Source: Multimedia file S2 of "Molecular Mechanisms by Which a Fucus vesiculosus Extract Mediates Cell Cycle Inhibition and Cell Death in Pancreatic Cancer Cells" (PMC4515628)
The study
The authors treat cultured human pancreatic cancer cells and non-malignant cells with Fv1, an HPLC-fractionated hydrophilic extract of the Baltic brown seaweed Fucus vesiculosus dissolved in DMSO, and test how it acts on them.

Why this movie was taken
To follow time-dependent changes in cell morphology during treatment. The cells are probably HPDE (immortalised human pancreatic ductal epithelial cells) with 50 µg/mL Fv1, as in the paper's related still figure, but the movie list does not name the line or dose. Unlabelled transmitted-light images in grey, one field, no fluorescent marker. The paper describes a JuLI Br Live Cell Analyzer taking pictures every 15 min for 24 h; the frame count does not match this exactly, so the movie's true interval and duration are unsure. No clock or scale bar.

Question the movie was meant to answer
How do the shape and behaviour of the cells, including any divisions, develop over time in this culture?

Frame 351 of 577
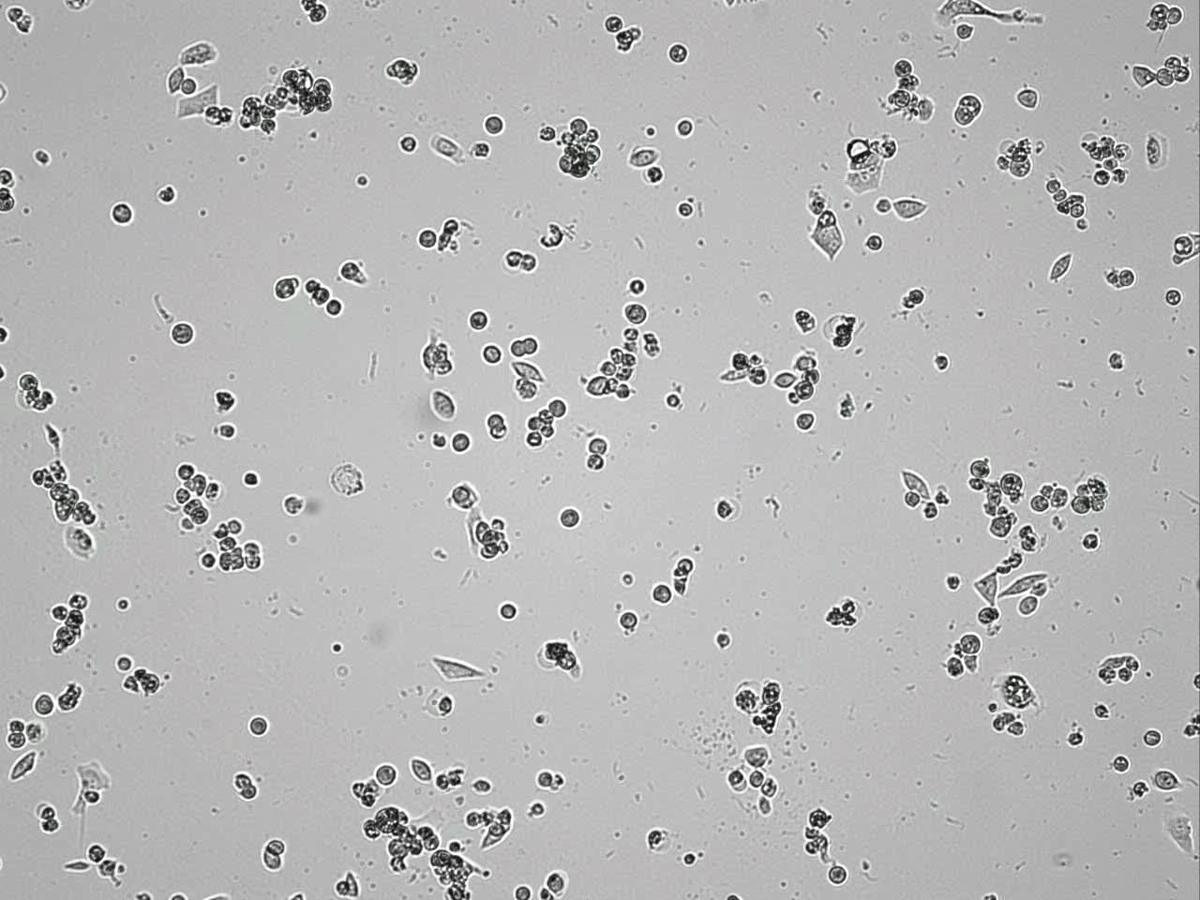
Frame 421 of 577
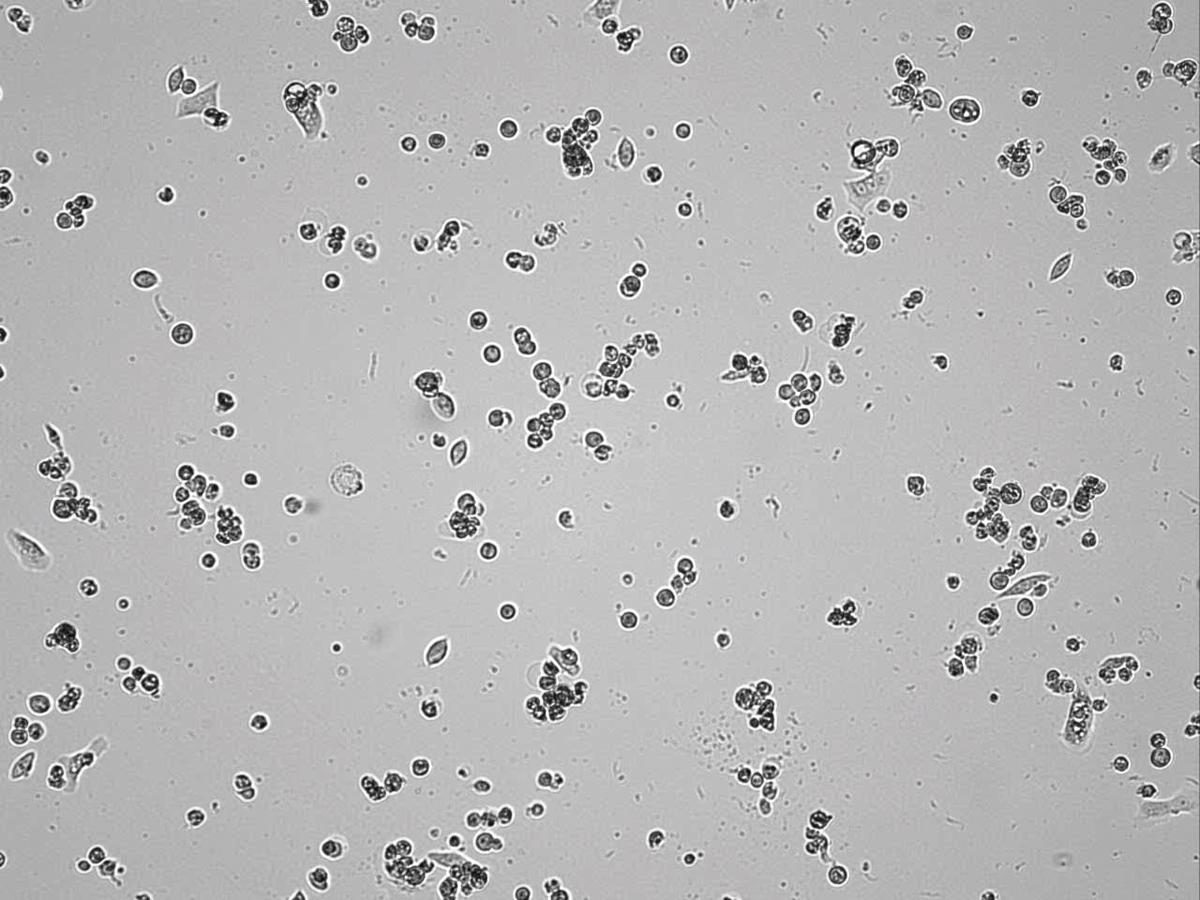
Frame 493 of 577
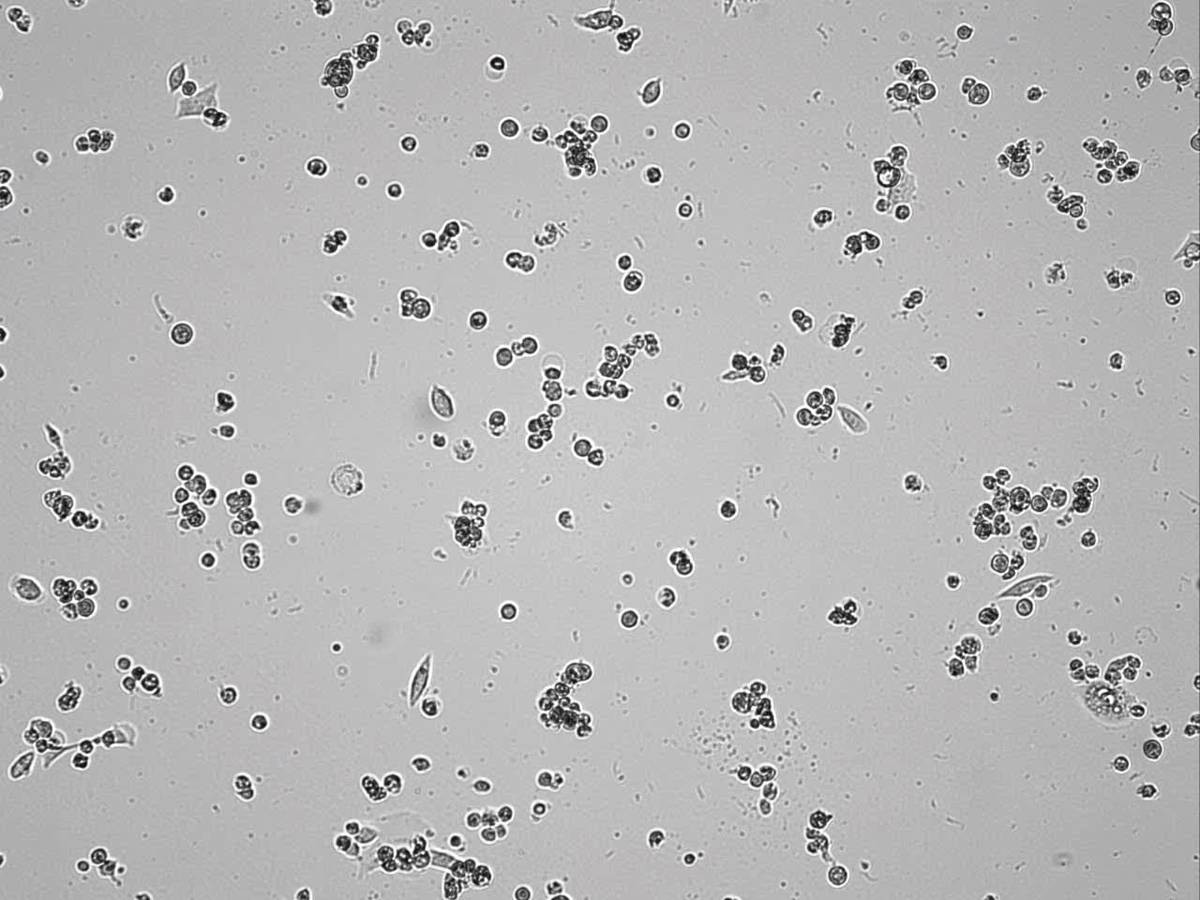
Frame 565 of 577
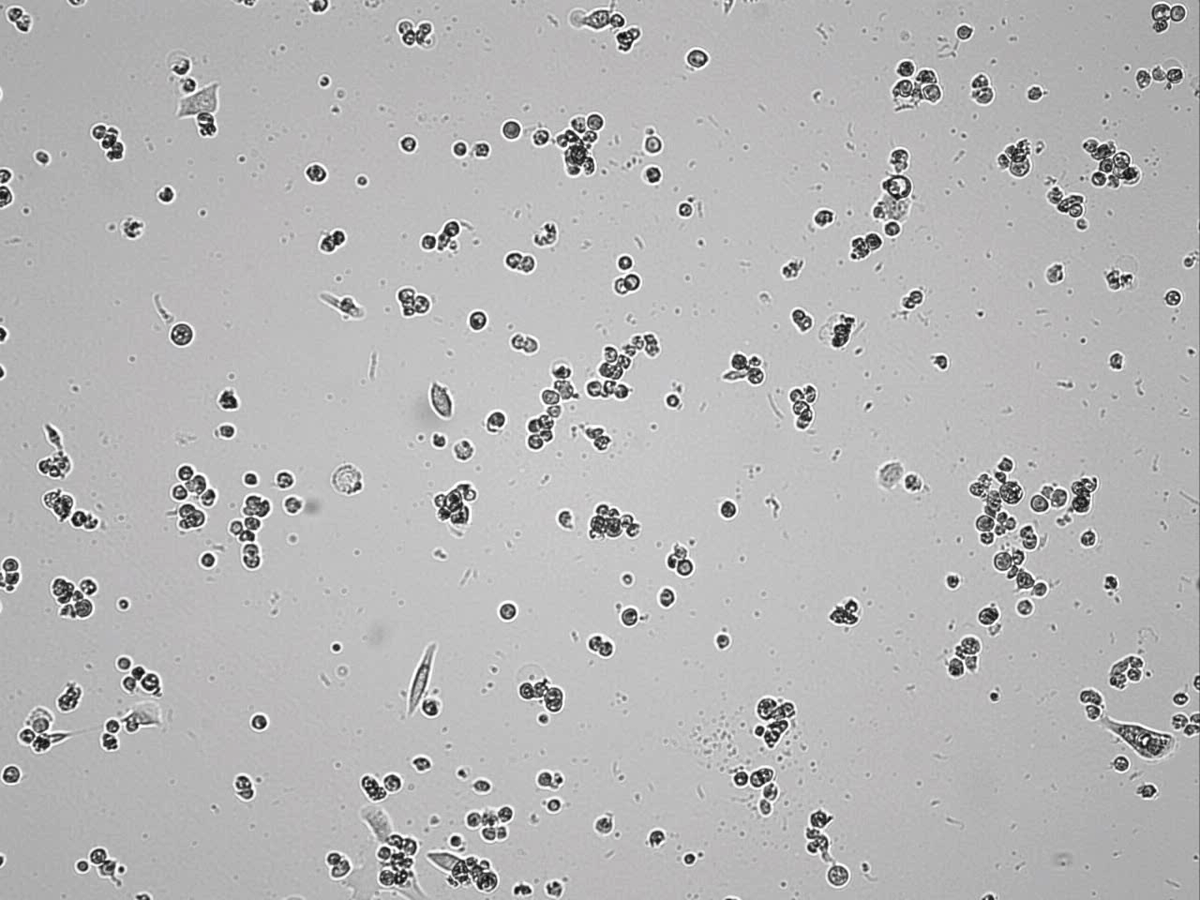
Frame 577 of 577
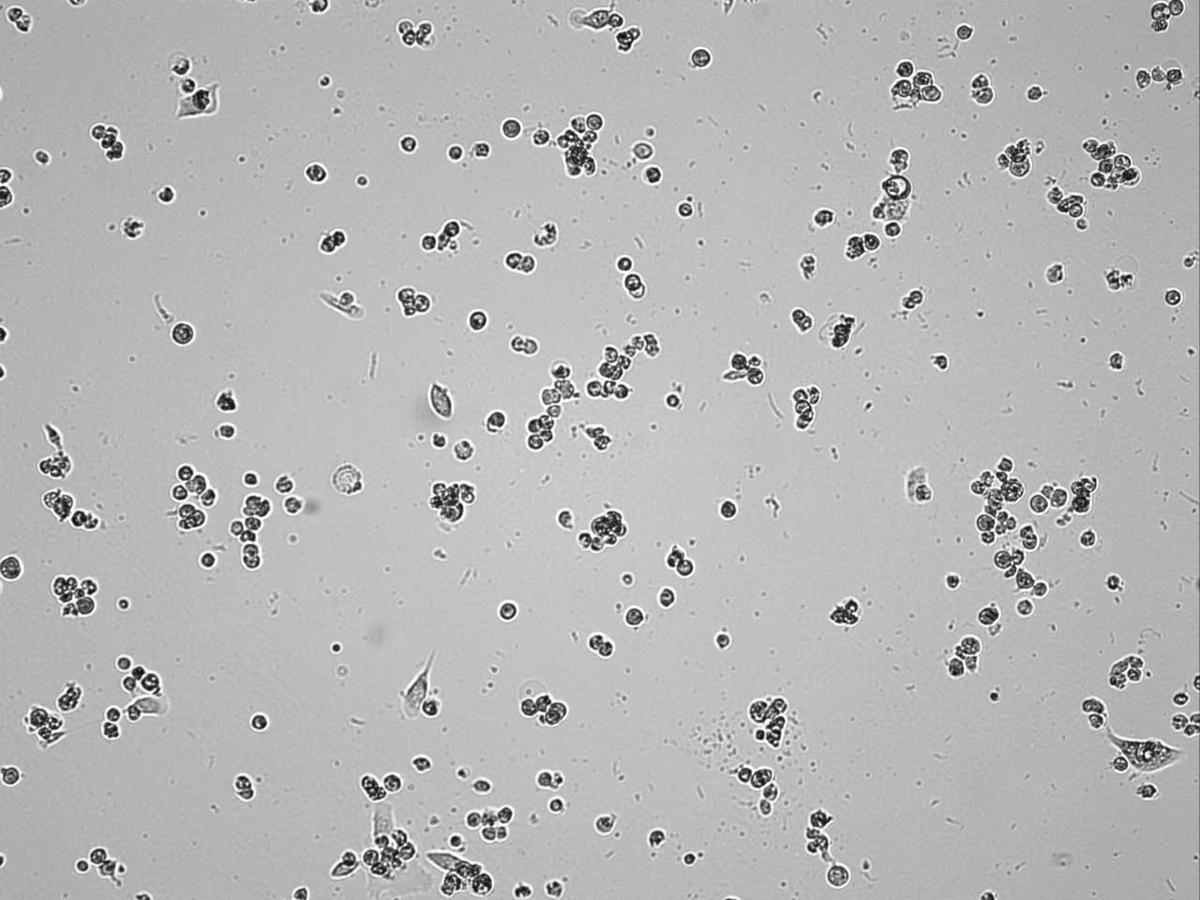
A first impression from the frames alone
Clumps travel while nearby single spheres stay fixed. Frames: a compact clump leaves the lower-centre group between 379 and 395, packs against the dark clump by 421, and most of it moves on toward the centre between 527 and 565. Several isolated round cells close to the path, and the granule field beside it, keep their positions. Inference: a bulk flow should shift at least some of the loosest single cells, so their stillness weakens simple drift. A spread or contractile carrier cell hidden under the clump, or unseen tethers, could move it. Against this, a large raised clump on a small attachment catches more flow than a low sphere stuck to plastic, so rolling is not excluded.

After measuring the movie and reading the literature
Loose dying cells mostly tumble one way
One clump of dying cells does cross the dish while most neighbours stay stuck, but ten loosened single cells and two smaller clumps hop the same general way, so a weak outside push on whatever has come loose explains it better than crawling.

No test of force was possible here: flow, tilt and adhesion were not measured, no membrane label or inhibitor was used, and the one other movie becomes a confluent sheet that cannot serve as a control. The cause below is therefore inferred.

The travel itself is seen. The clump breaks from the lower-left mass between frames 386 and 387, moves up and right, meets a second clump by 421, rests until 541, then moves most of the way to the centre by 557. The picture is steady. The clump sits for long spells, then covers up to 75 pixels in one frame; it turns, changes outline and sheds cells. At release the spread cell beneath the parent mass stays behind, and no flat cell shows under the travelling clump.

The reader was right that most nearby singles stay: 20 of 44 end within 6 pixels, and 15 of the 23 lost tracks still had the body in place at the loss. But stillness of the stuck ones does not exclude drift of the loose ones. After frame 300, all 29 of 29 single-body steps of at least 12 pixels were up-image, in 10 of 10 tracks. Two smaller free clumps hop the same way. Early, mostly living cells show no such bias.

The bias is not universal. Among clumps, 26 of 34 strict events are up and 8 are down. Two of the 8 are a remnant clump that moves 24 pixels left and 40 down, one is the focal clump turning, two involve a large granular or spread cell, and three are unexplained. Small late steps are 54 of 76 up, and frames 200-300 show no bias. Shared timing is weak.

So I commit, at about 78%, to passive rolling or sliding of this one clump under a weak sideways push from tilt, convection or medium movement. A hidden carrier cell is the main rival at about 13%, because one other clump does ride on a visible spread cell. I make no claim for every clump.

Figure 3, the captioned figure for this experiment, and the supplement text do not mention clump travel. Cells rolling along an imposed flow are already reported, and drifting non-adherent cells are a known confound. Little is left as new: displacement of rounded bodies late in this movie should not be read as migration. Pixel and frame units are used because the true interval is unsure.

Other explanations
1. Live carrier cell hidden under the focal clump: about 13%. For: 1 clump inspected, upper left, visibly rides on a spread cell at 363-440, and some clump steps elsewhere oppose the bias. Against: the visible carrier is left behind at release; no lamella seen; 75 px in one frame, then long rests. A carrier fully hidden by dark cells cannot be excluded.
2. Unseen tethers: about 4%. For: sudden jumps. Against: would need up-image pulls on 10 of 10 single tracks.
3. Collective motility of the clump itself: about 4%. Against: its outline tumbles and it fragments.
4. Stage shift, splice or repeated frames: <1%.

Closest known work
Nearest, PMC10670461 (opened at keyword passages): under imposed flow FTC-133 cells detach, migrate and roll in the flow direction. Same: detachment and common direction. Differs: known flow, other cell line, no drug. What is left is only that similar motion appears in this nominally static treated culture, which is a caution rather than a discovery.
PMC3422298 (opened at keyword passages): removes non-adherent cells so drifting cells are not counted as migration-driven aggregation; names the confound in another system.
PMC6857480 (search opening only): review of detachment under shear.

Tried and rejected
Nearest-blob tracking switches identity at mergers, so a check centroids were used; a check gave no output and was rewritten as a check. Early all-object matching contains false long matches and serves only as the no-bias check. The control test is dominated by monolayer movement. Of 62 loose clump matches 38 were up; 34 passed the stricter overlap filter, a selection made by me, and up to 18 were pictured. Tiny specks were not used as a flow gauge because most look fixed. Searches on drift, tilt and corpse-carrying returned no report of this motion in a static culture; they cover titles and abstracts only.

